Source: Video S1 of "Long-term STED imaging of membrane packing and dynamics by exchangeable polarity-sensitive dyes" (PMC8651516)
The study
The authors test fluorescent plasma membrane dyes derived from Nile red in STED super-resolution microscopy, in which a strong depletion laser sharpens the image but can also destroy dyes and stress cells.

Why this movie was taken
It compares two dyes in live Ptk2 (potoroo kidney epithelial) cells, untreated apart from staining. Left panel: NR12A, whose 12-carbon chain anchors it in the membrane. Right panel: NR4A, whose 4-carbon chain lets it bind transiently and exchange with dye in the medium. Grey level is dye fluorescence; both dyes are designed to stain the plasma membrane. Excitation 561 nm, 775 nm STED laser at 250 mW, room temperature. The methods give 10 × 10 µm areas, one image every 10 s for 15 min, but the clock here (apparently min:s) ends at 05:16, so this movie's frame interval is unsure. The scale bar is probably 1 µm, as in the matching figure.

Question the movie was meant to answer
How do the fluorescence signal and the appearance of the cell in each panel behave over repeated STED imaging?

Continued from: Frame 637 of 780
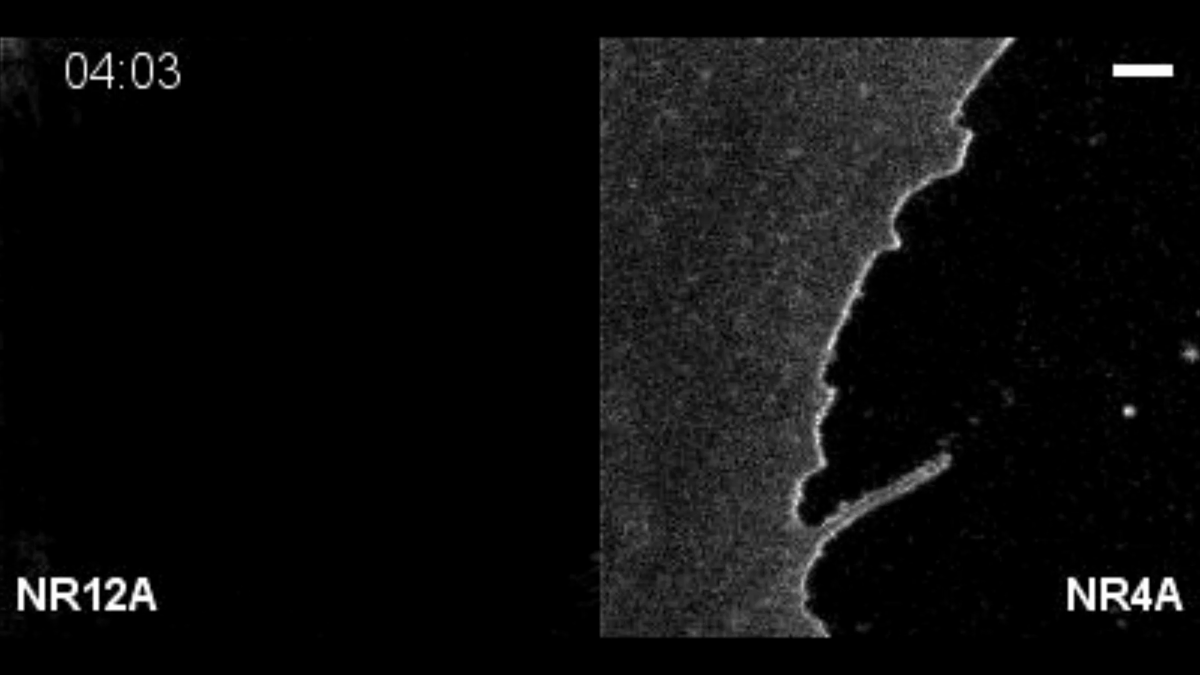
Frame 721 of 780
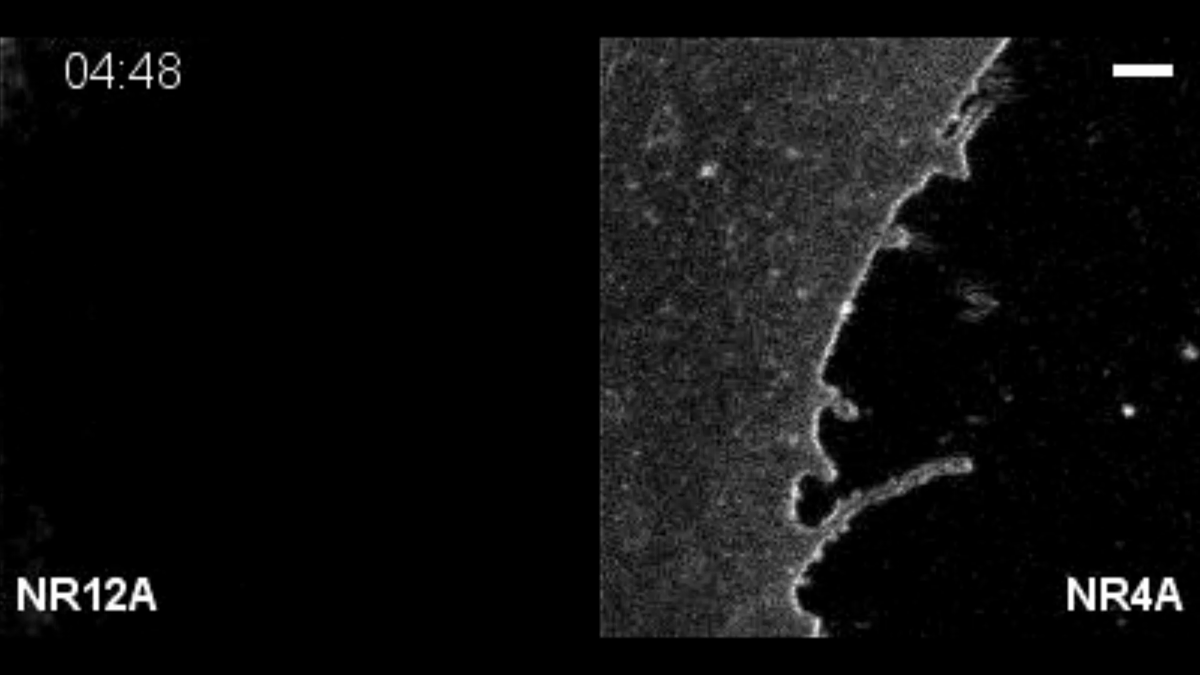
The NR4A cell's membrane is losing its stable edge and pushing out loose outgrowths. One point on the upper margin sharpens by 4:16 and swells by 4:25. By 4:38 it trails a ragged strand more than 1 µm long, and by 4:48 only a stub remains, with a separate-looking fragment about 1 µm away. The fragment may have been shed, or its link may be out of focus. Loops open at the top corner from 4:32 and a curled bud appears lower down by 4:48. Their streaked outlines suggest floppy membrane moving during the scan, probably poorly supported by actin.

The process lengthens by about 0.3 µm, mostly after 4:38, reversing its latest shortening. Spots brighten in the sheet, possibly folds or vesicles. This clustering of changes strengthens the case for light damage, perhaps through lipid oxidation or cortical detachment, though without an unexposed cell it remains unproven.

The NR4A sheet now brightens, by nearly 10% since 4:03 and between the spots as well. That is more than simple balance with bleaching: extra folded membrane, dye reaching internal membranes or a change in lipid packing could each add signal. Exchange thus preserves visibility but not membrane integrity. NR12A stays faint at its outer borders.

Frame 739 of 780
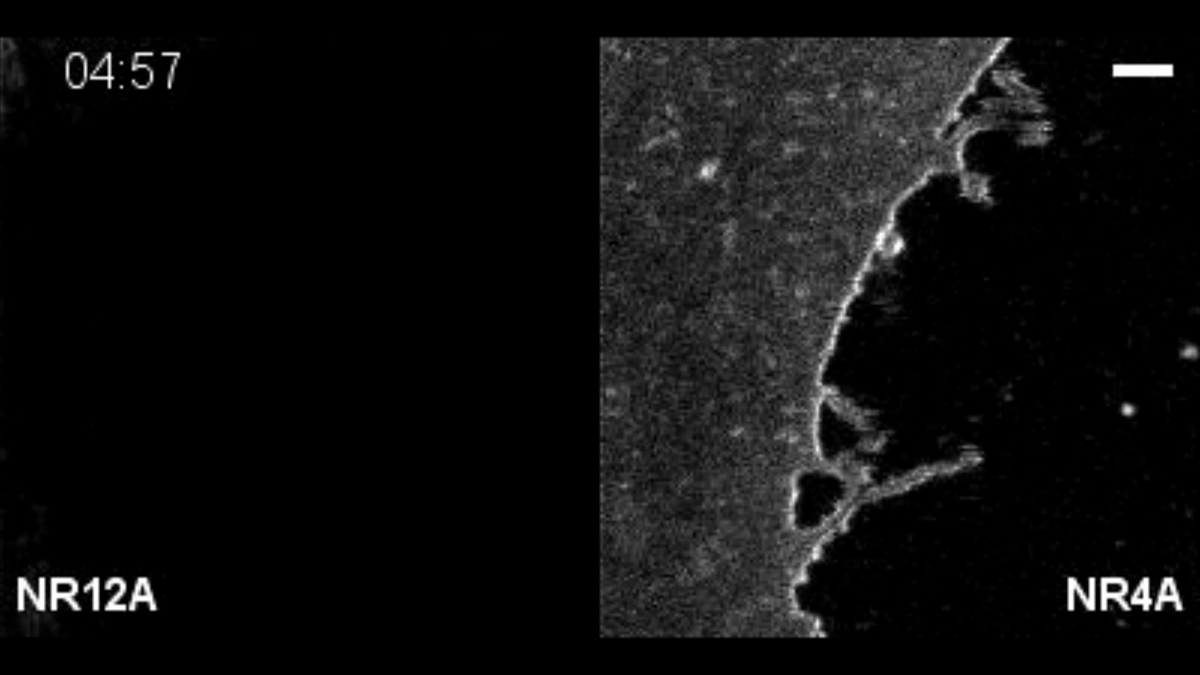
The NR4A cell's margin keeps shedding or extending loose membrane, and this is accelerating at several sites within 9 s. Many outgrowths start at the points of its scallops. The upper corner buds by 4:51 and becomes a ring about 0.4 µm wide, the curled bud lower down opens into a wavering strand about 1 µm long, and the top loops spread into a streaked frond. The next point down sends an outgrowth against the process base, so the bay looks closed in this plane, though fusion is not shown.

The earlier stub rounds into a ring at the edge. The loose fragment appears as two moving pieces at 4:51 and is gone by 4:54, which favours shedding.

Between these sites the margin hardly moves, so excess, poorly anchored membrane is likelier than whole-cell retraction. Weakened cortical attachment after light damage is probable but untested. NR4A stains the outgrowths too, while the NR12A patch stays almost entirely dark.

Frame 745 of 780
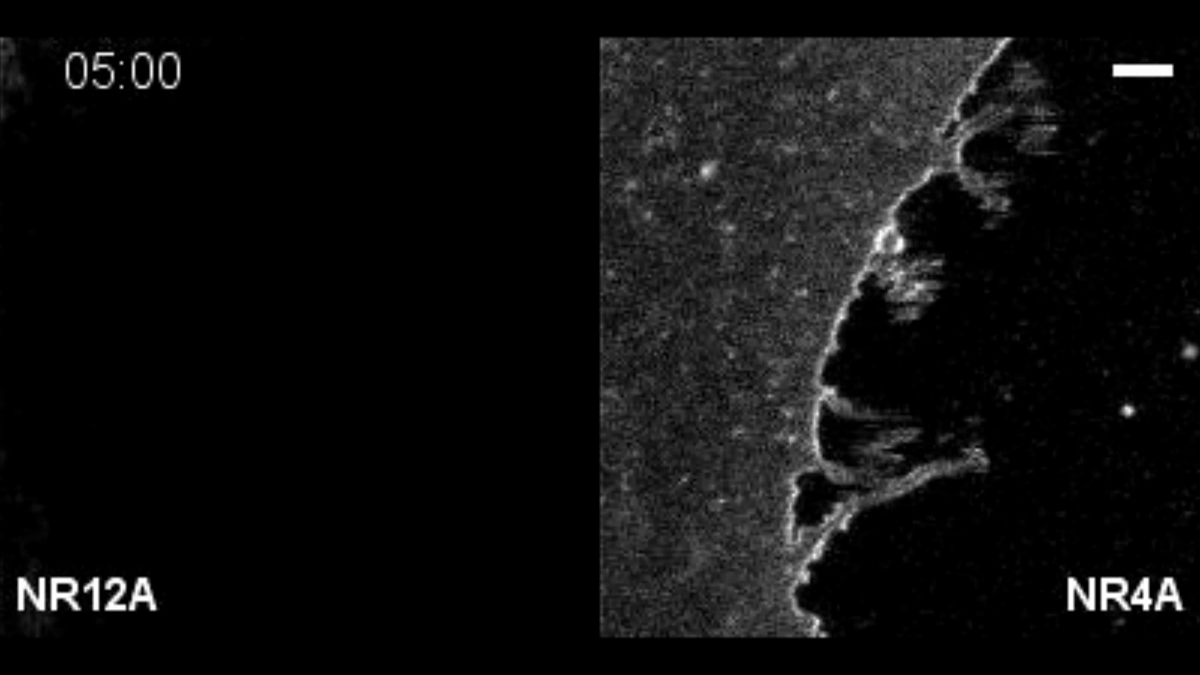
The NR4A cell is losing control of still more of its edge. Just below the ring, where only faint streaks showed at 4:57, a frayed patch of membrane about 1 µm across appears within 3 s. Actin-driven protrusions typically advance at about 0.1 µm/s or less, so loose membrane probably unfurled or swung into focus.

The earlier outgrowths loosen too. The upper-corner ring opens into a ragged strand, and the strand lower down reaches about 1.5 µm, broken into streaks because it moves between scan lines. Both stay rooted at the margin's points, so these sites still tether the membrane. The process keeps roughly its length, but it curves more and its tip widens, possibly as membrane slackens around its core.

The margin itself barely moves and the ring holds its place, so this still looks like local detachment from the cortex. Light damage remains the probable cause. NR4A continues to stain sheet and outgrowths; the NR12A patch is still dark.

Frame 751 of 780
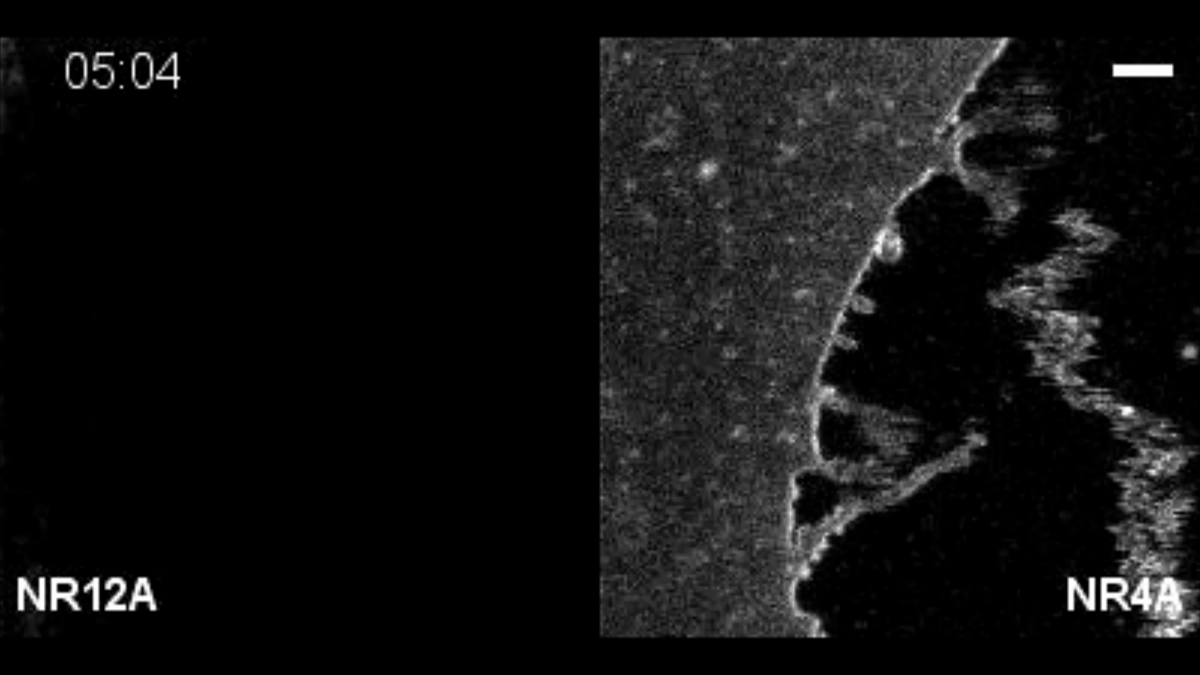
A long ribbon of membrane now waves in the medium beside the NR4A cell, spanning more than 7 µm and running out of the patch at its lower end, where nothing similar was visible 4 s earlier. That is too fast for actin-driven growth, so it was probably swept or unfolded into the focal plane. It shows no link to this margin here, so it could be shed membrane or a floppy tether from elsewhere on this cell or a neighbour. Movement between scan lines makes its width and zigzags unreliable.

The frayed patch below the ring disappears, leaving two small buds at the margin. It may have detached, and could even have contributed to the ribbon, or simply left focus. The process straightens and its tip swings about 0.3 µm toward the upper margin, so the earlier curve and widened tip were partly transient.

The margin still holds, which argues against whole-cell collapse. NR4A visibly stains the ribbon; the NR12A patch remains dark.

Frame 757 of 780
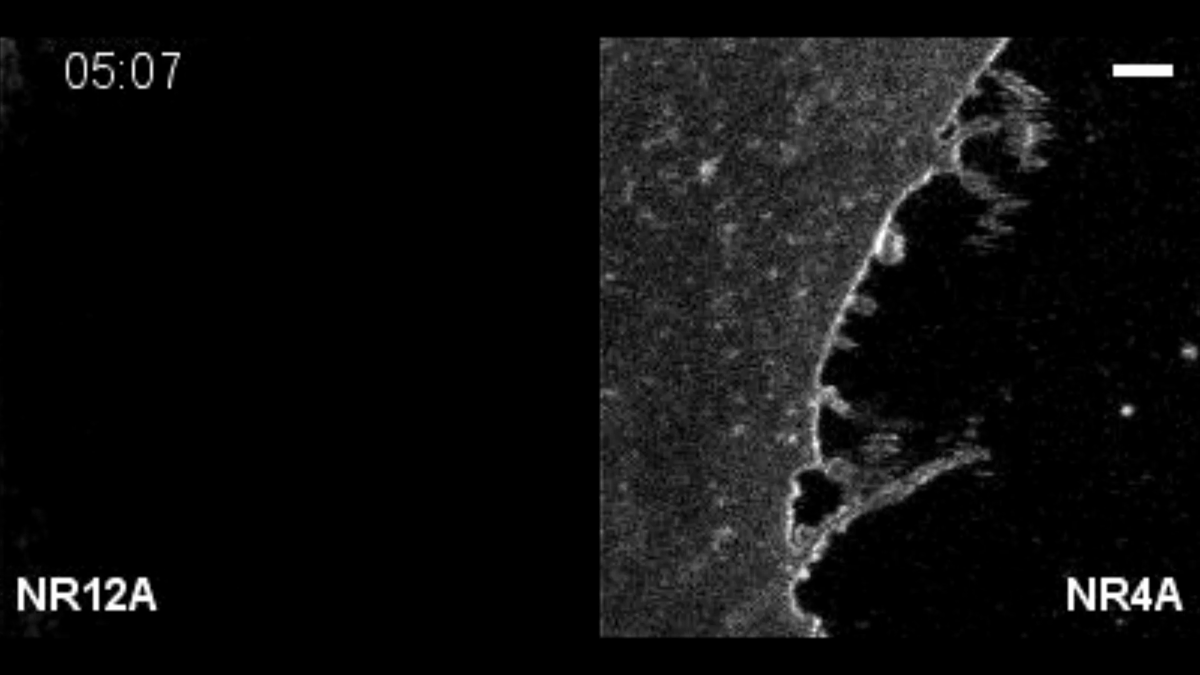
The ribbon beside the NR4A cell leaves the imaged plane within 3 s, while the particle it had crossed and the others nearby stay in place and sharp. The ribbon itself therefore moved, rather than the focus, and such quick passage fits membrane drifting or flapping in the medium. Whether it was shed or is still tethered out of view remains open.

The cell's own outgrowths are still loosely held. The lower strand now shows only a short stub at the margin and a separate streaked patch about 1 µm away, so its middle has either broken or swung out of focus. The top frond arches more clearly. The process tip swings back by about 0.2 µm, largely undoing its last move, which looks like passive swaying more than directed actin growth.

The ring, the two small buds and the margin hold, so local anchorage still survives between the loose sites. NR4A staining persists; the NR12A patch stays dark.

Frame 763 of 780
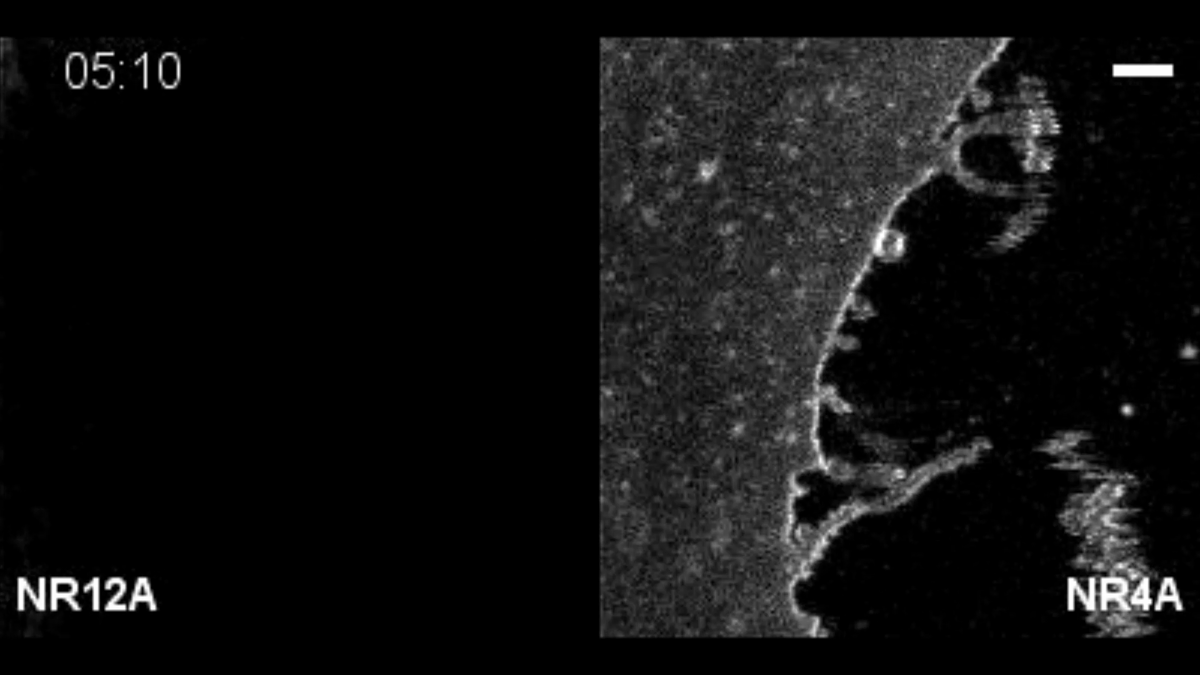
The NR4A cell's surroundings still hold loose membrane that moves in and out of the imaged plane. A broad, jagged piece about 3.5 µm long, running out of the patch at its lower end, appears beyond the process tip within 3 s, near where the ribbon passed earlier. If it is the same membrane, its return favours a flapping tether or lingering debris over membrane that simply drifted away, but a second piece is possible.

The outgrowth next to the process base now lies against the process farther out, near a bright spot, and a dark gap separates them closer in. This change argues against stable fusion there and fits two floppy membranes touching. The process bends into a shallow S while its length hardly changes, again suggesting passive flexing. The top frond curls into a nearly closed loop more than 1 µm across.

The ring, buds and margin stay put, so local anchorage survives. NR4A still stains it all; the NR12A patch stays dark.

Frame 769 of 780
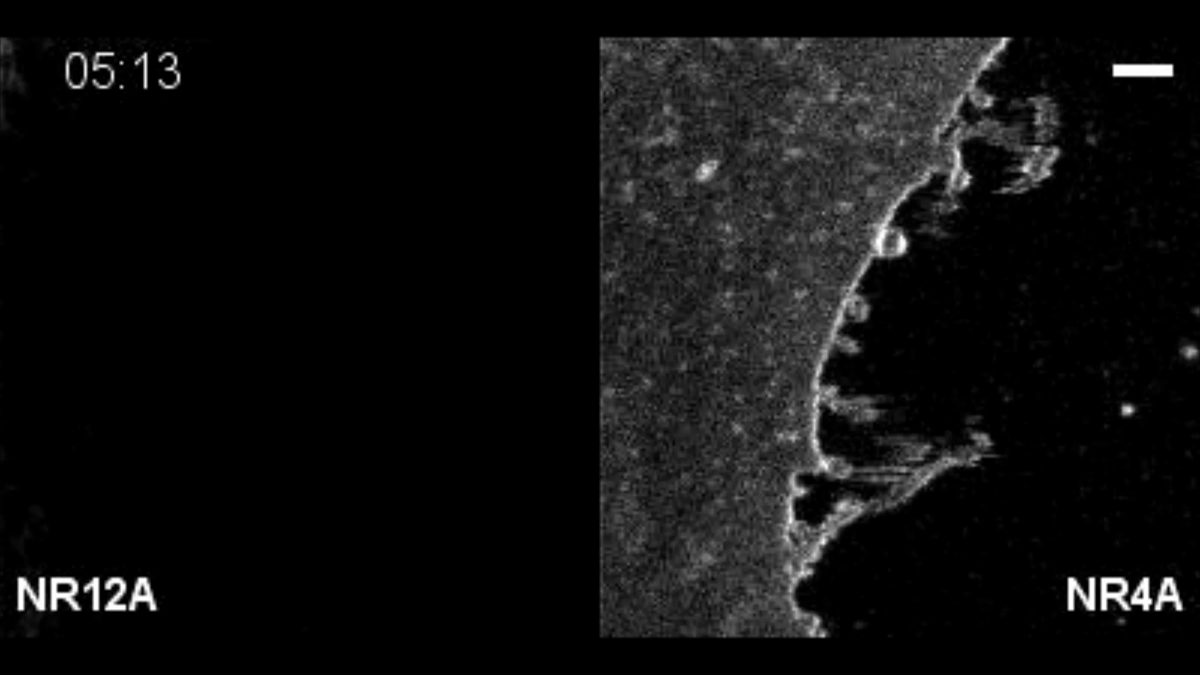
The NR4A cell's process, until now cleanly outlined, is losing its smooth shape. Within 3 s its outer half frays and its tip becomes ragged, and a bright bump about 0.3 µm across appears on its side nearer the base. Its reach hardly changes, so it is not simply retracting. Its membrane has probably slackened around a weakened core, although loose membrane from the neighbouring outgrowth, now drawn out in streaks toward it, could account for some of the fraying.

Other outgrowths keep moving between scan lines: the top frond's loop breaks into streaked pieces, and the strand below the buds reappears nearly 1 µm long. The upper bud rounds into a small ring, as membrane freed from cortical support might. The large jagged piece is gone while the particles stay sharp, so it moved away, still without revealing whether it is tethered.

The margin and larger ring hold, so damage still looks local. NR4A stays visible; the NR12A patch stays dark apart from its faint borders.

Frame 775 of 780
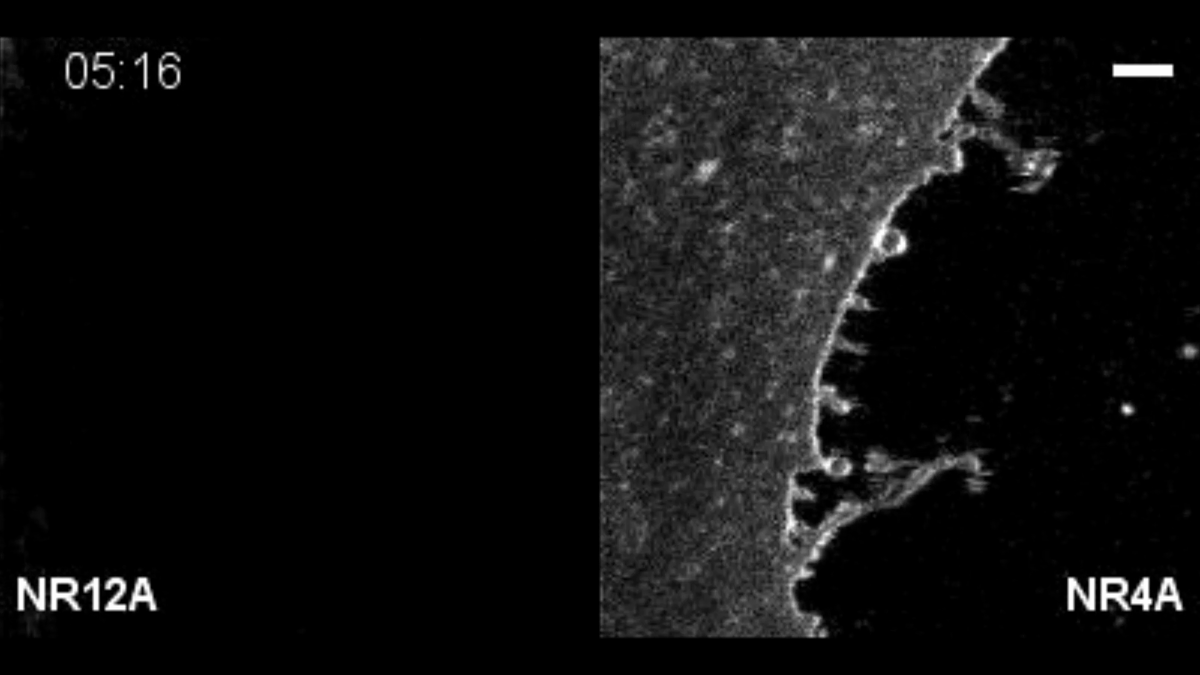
The NR4A cell ends the movie with its main margin continuous but its loose membrane still reshaping. Within 3 s the upper-corner bud and its streaks disappear, leaving a bare, angular edge; they may have been shed or swung out of focus. The small ring below opens into a short tag, so its rounding was transient, and the strand lower down shrinks to a roughly 0.5 µm stub. A ring about 0.4 µm across now stands out at the root of the outgrowth beside the process. The top frond again shows a strand joining its streaked patch to the cell, evidence that some loose membrane remains tethered.

The process regains clearer walls along its outer half without changing its reach, so some of its earlier fraying was probably motion or overlapping membrane. Its tip, however, now hooks away from the upper margin, so it is still limp.

NR4A's sheet ends slightly brighter than it began, after a rise of 15–20% since 4:16. Exchange has kept the remodelling visible, and the rise itself may report extra folds, internal staining or altered packing. Light damage is the probable cause. NR12A bleaching hides whether its cell suffered similarly, so its darkness does not show that it was healthier or sicker.

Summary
The plasma membrane is a fluid bilayer whose shape depends on tension and attachment to cortical actin. NR12A is anchored in it, so bleached molecules are replaced mainly by diffusion. NR4A binds briefly, so the medium can resupply it everywhere. The NR12A membrane halved in brightness by about 0:03 and its centre was nearly dark by 0:12; the upper margin faded out by about 1:00 and the glow at the interior border over the next minute or so. Faint spots, folds or loops near that border from about 2:55 never refilled the centre. The NR4A sheet lost about 15% in its first two scans, recovered slowly to about 90% by 3:08, then rose from 4:16 to slightly above its starting level at 5:16.

The NR4A cell at first changed slowly: its process shortened by about 0.7 µm, to roughly 2.7 µm, and swayed while the margin stayed stable. Small bumps arose from about 3:34 and serrated the edge by 4:03. From 4:16, loose strands, buds and rings formed, mostly at scallop points, and a ribbon of unknown origin passed at 5:04. The main margin remained continuous. Weakened cortical support after light damage is probable but untested.

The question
The movie answers clearly for signal and partly for cell appearance. NR12A is nearly dark within about 30 s (frames 187, 193 and 235), whereas NR4A remains readable to the end (frame 775), as expected if exchange offsets bleaching. The NR4A cell looks stable at first, develops a serrated edge by 4:03 (frame 637) and sheds or extends loose membrane from 4:16 (frames 721 to 775), so lasting signal does not mean an undisturbed cell. Other work describes long NR4A STED imaging as minimally toxic (PMC13714808), so this outcome may depend on laser dose and cell. The NR12A cell's later appearance cannot be judged, although one streaked piece of stained membrane passed beyond its margin at 4:03 (frame 637). With one cell per dye and no unexposed control, the movie cannot prove light damage or show which dye is gentler.

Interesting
First, the NR4A edge stayed fairly stable for over 3 min, then deteriorated at several sites within about 1 min. Damage might accumulate to a threshold, such as cortical failure. The timing is clear, the cause uncertain. Vary laser dose and dye concentration, include unstained and unexposed cells, and add an oxidised-lipid probe or antioxidant.

Second, outgrowths often started at scallop points while the margin between held. These points may be adhesions or actin anchors where freed membrane stays tethered. I am moderately confident of the pattern, but not the mechanism. Image labelled actin, ezrin and paxillin together with the membrane, and measure membrane tension with optical tweezers.

Third, bright spots became more common in the NR4A sheet from about 4:03, and the whole sheet brightened by 15–20% in the last minute, together with the loss of edge stability. Endocytic vesicles, repair-related membrane, folds, internal staining or looser lipid packing could each contribute. The increase is clear, its source unknown. Test with two-channel emission ratios for packing, three-dimensional imaging, endocytic markers, an endocytosis inhibitor and a calcium reporter for membrane wounding.

